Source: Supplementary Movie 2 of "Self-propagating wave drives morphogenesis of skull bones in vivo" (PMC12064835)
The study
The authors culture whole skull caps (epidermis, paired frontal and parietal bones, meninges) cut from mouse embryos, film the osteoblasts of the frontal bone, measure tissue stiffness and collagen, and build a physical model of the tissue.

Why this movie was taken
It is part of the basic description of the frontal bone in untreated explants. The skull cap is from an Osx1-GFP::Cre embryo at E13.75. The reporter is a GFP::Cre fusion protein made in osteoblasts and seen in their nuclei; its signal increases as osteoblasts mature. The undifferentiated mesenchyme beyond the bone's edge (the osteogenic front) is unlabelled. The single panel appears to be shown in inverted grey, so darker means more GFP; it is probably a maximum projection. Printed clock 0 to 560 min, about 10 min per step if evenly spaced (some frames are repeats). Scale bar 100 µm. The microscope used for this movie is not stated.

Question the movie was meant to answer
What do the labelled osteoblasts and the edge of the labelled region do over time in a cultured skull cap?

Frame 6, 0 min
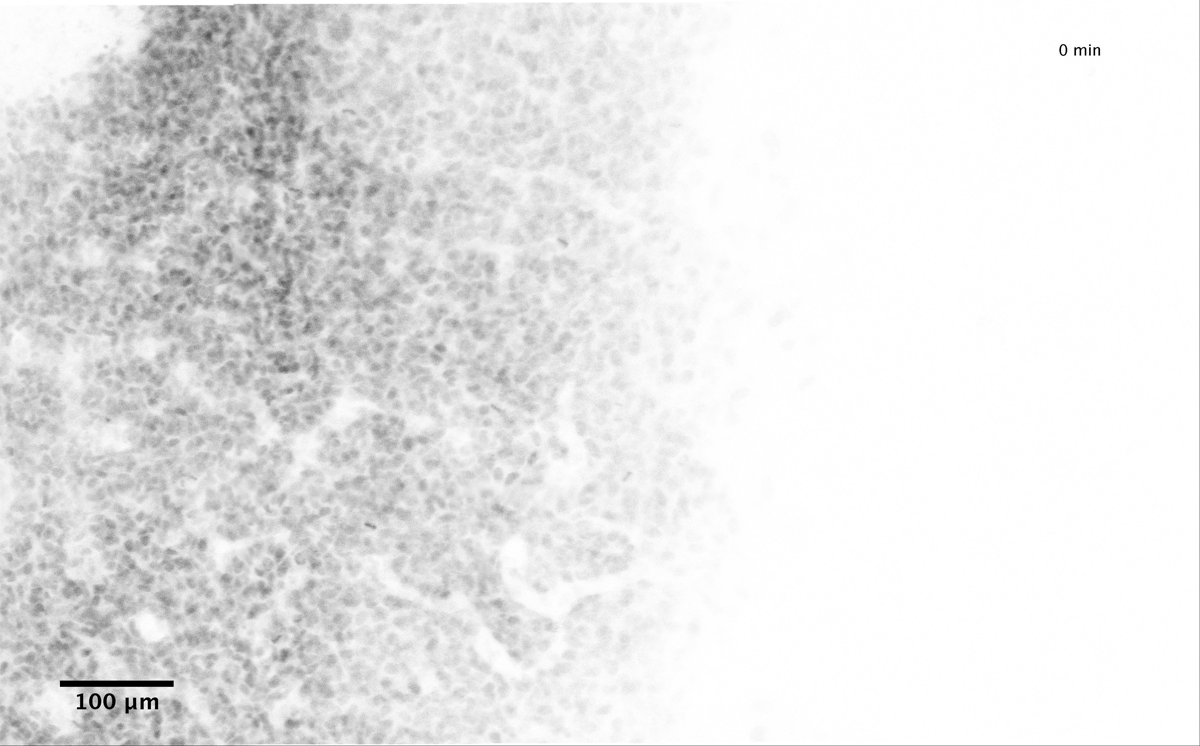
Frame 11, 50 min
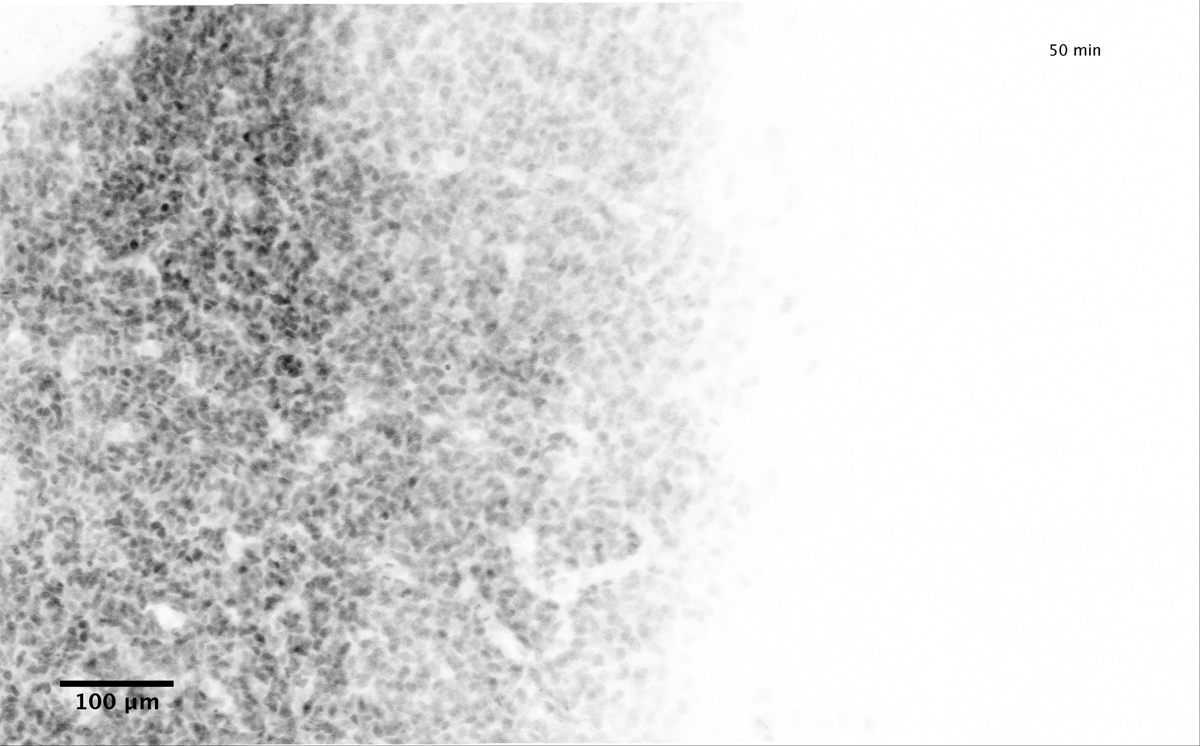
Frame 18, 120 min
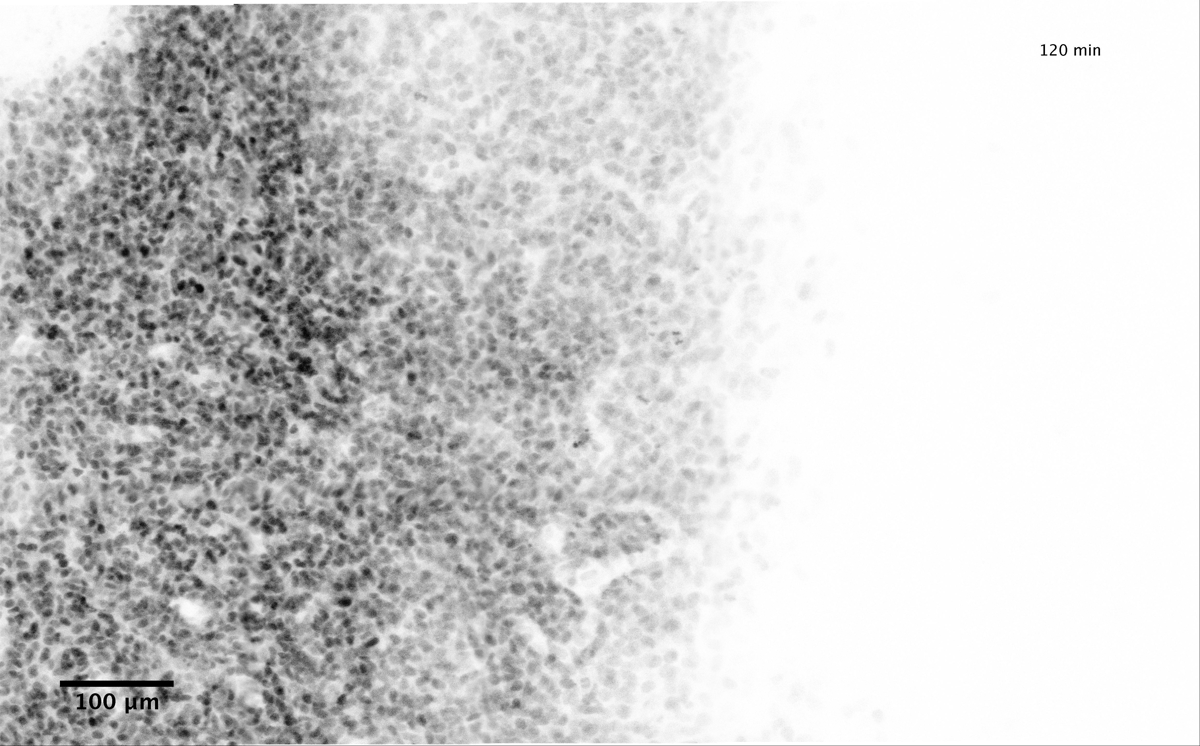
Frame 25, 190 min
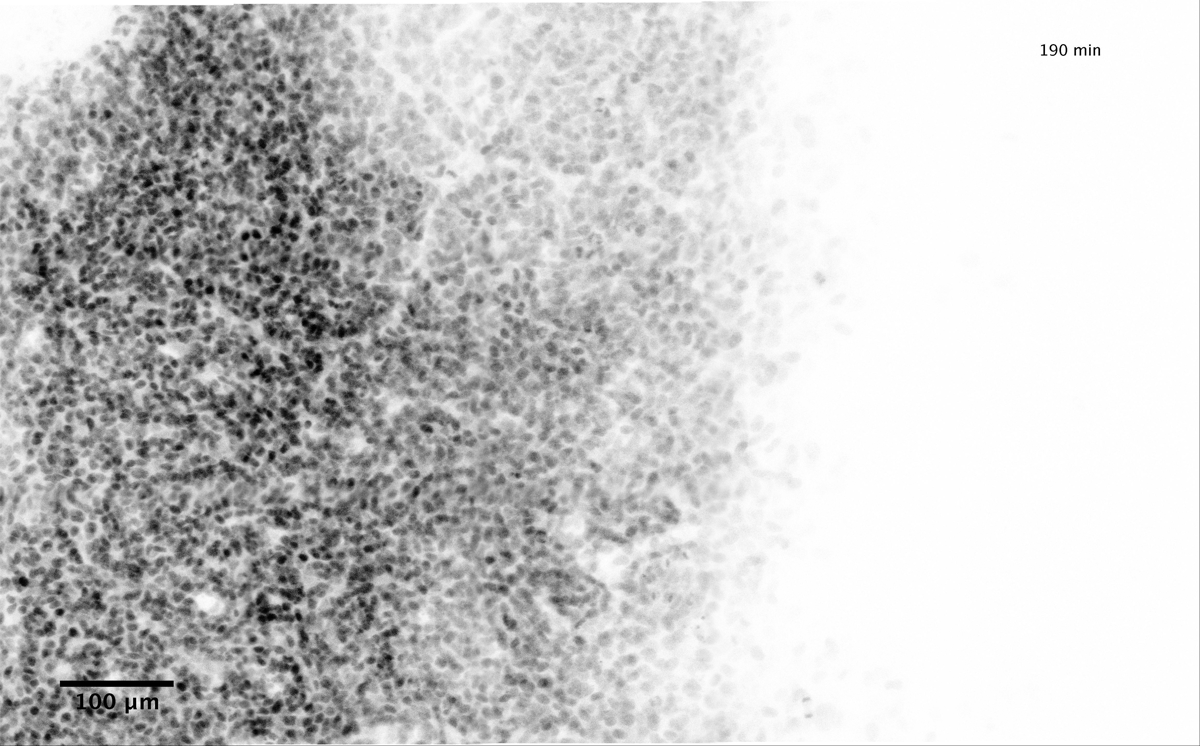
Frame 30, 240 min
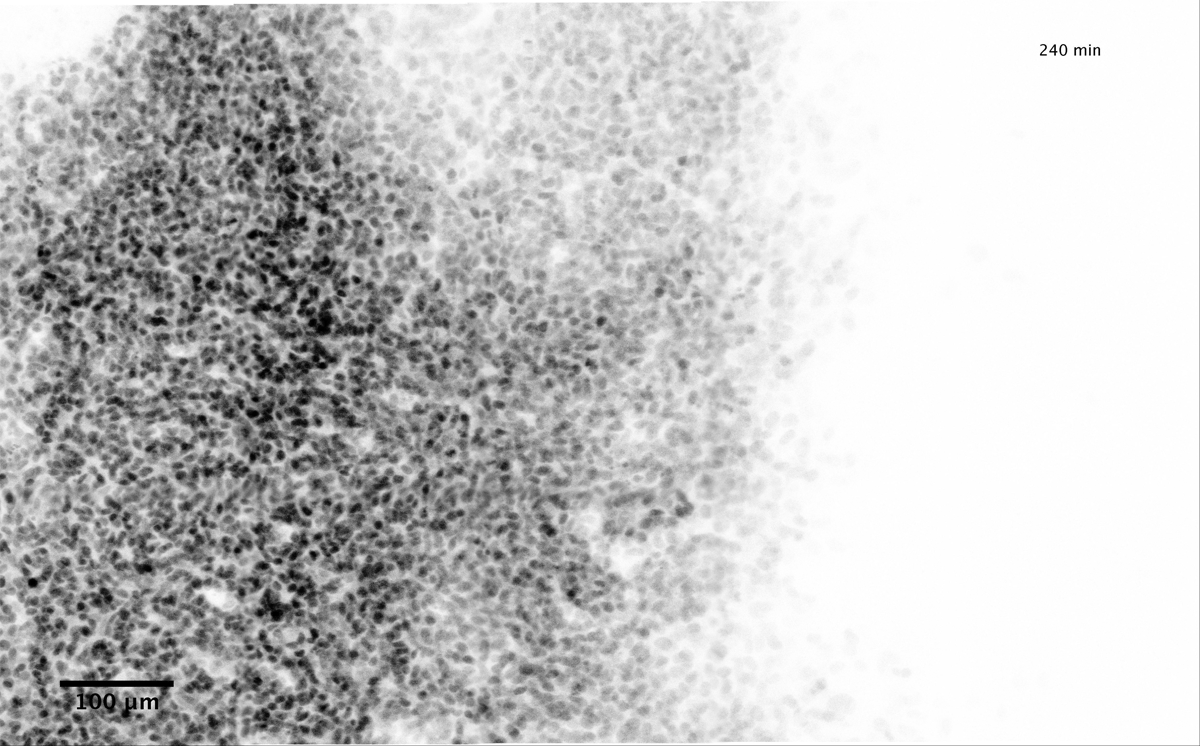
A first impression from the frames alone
The sheet lengthens toward the front and narrows along it with almost no area gain, like convergent extension. Seen: the tracked tissue lengthened outward by about 11% and shortened along the front by about 8% (earlier notes), while marginal nuclei travelled 100-115 µm. Known: growth pushing a sheet outward would normally add area, whereas convergence by cell rearrangement, or anisotropic pulling and explant relaxation, conserves it. Inference: advance may include neighbour exchange or directed passive flow rather than simple proliferative expansion. Thickness is not visible in a projection, so volume could still change.

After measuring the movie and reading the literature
Bone sheet's narrowing may be early explant settling
In one of four filmed skull-cap fields the labelled bone lengthens about 11% toward its front and shortens about 8% along it, but the steady area averages an expanding top and a shrinking bottom, and the shortening comes mostly early while the explant turns, so settling or tilt (not tested directly) explains it better than cells changing neighbours.

What cannot be tested comes first: the movie is a projection of one labelled layer, so depth and the motion of the layers above and below are unknown. The cause given here is inferred, for one explant.

The first reader saw the bone lengthen toward its front and narrow along it while keeping its area, and thought of convergent extension, in which cells squeeze between one another. The whole-sheet numbers are right. Two trackers agree: 11% longer, 8% narrower, area up about 3%. The picture is a fixed stitched mosaic, so registration did not create this.

The likeness fades when space and time are separated. The upper bone gains 24-30% in area, the middle is unchanged, and the lower bone, said to show the effect best, narrows about 12%, lengthens only 4-7% and loses 6-8%. These opposite changes appear within 100 minutes, which I infer is more like a curved sheet flattening or tilting than growth. The lower bone does most of its narrowing before it lengthens at all. Across the sheet, narrowing tracks the explant's 4° rotation in time and dies away while lengthening continues.

It is seen in 1 of 4 movies. None of the three other front fields lengthens, in whole or, for the two retested, in their labelled halves, though Movie 4's half may narrow by 3%. Those fields miss the deep interior.

On neighbours, my evidence is mixed. Among 126 tracked nuclei of 574 in the lower bone, 88% of links were kept, against 96-100% in stretch and noise controls. So some links changed, but the tracked nuclei are too sparse to be true neighbours. The paper finds relations mostly kept (Fig. 1M).

The paper already contains the lengthening, as a velocity profile peaking at the front (Fig. 3C), and the slowing. Its Fig. S4C draws this movie's fronts, and its model sets along-front motion to zero. I found no narrowing or two-dimensional area budget.

Against my reading: the narrowing does not rebound, the tilt required is large, and explants without a bone centre reportedly expand little, although mounted tissue that settles should also shift.

I conclude that passive flow is supported, neighbour exchange is not shown, and early settling or tilt probably (about 60%) gives most of the narrowing. Depth-resolved, large-field movies of several rested explants would decide.

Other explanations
1. Active convergent extension by neighbour exchange. For: whole-sheet 1.11 by 0.92 with +3% area; 12% of links between tracked nuclei changed, more than the 0-4% of my affine and noise controls. Against: narrowing precedes lengthening; the region that narrows most loses area; absent in 3 of 3 other movies; paper's Fig. 1M reports mediolateral relations mostly kept (n=60, N=4). My link test cannot decide: only 22% of nuclei were tracked, about 29 µm apart, so links are not cell contacts; windows favour coherent motion; there was no positive control. About 10%.

2. Passive anisotropic in-plane flow without an exchange programme (pull along the growth axis, rebound of cut tissue). For: smooth coherent field; sparse cells ahead carried along. Against: does not alone give +24-30% area at the top. About 23%.

3. Oriented division. For: the paper's divisions lie along the growth axis (Fig. 1K, L). Against: explains lengthening, not narrowing or area loss. About 5% as main cause of the paired strain.

4. Tracking or registration artefact. Against: two trackers agree and mosaic borders are fixed. About 2%.

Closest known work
PMC12064835 (source; the only paper opened): same movie, same lengthening as a velocity gradient, same slowing, rearrangement reported as limited. Left as new: the narrowing along the front, the opposite area changes and their early timing, in one explant.

PMC8481280 (zebrafish gastrulation strain maps; abstract opening only, not opened): same kind of measurement, nuclear positions turned into convergence and extension strain; different organism and tissue.

PMC8871685 (2-D calvarial suture explant culture; abstract opening only, not opened): related preparation; its opening mentions no strain analysis.

Five searches of PMC titles and abstracts gave no paper on convergent extension of calvarial osteoblasts.

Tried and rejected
Texture elongation as a stand-in for nuclear shape: did not clearly follow the affine prediction, but noisy and without a positive control, so not used. Patch strain at x>750 in the main movie (Fxx 0.73): faint noise there can bias motion to zero; nuclei used instead. Outermost bins of Movies 4 and 5 give near-zero speed, probably fixed features, and were ignored. First neighbour run returned no output; a smaller run worked but is inconclusive. Registration-induced strain rejected.

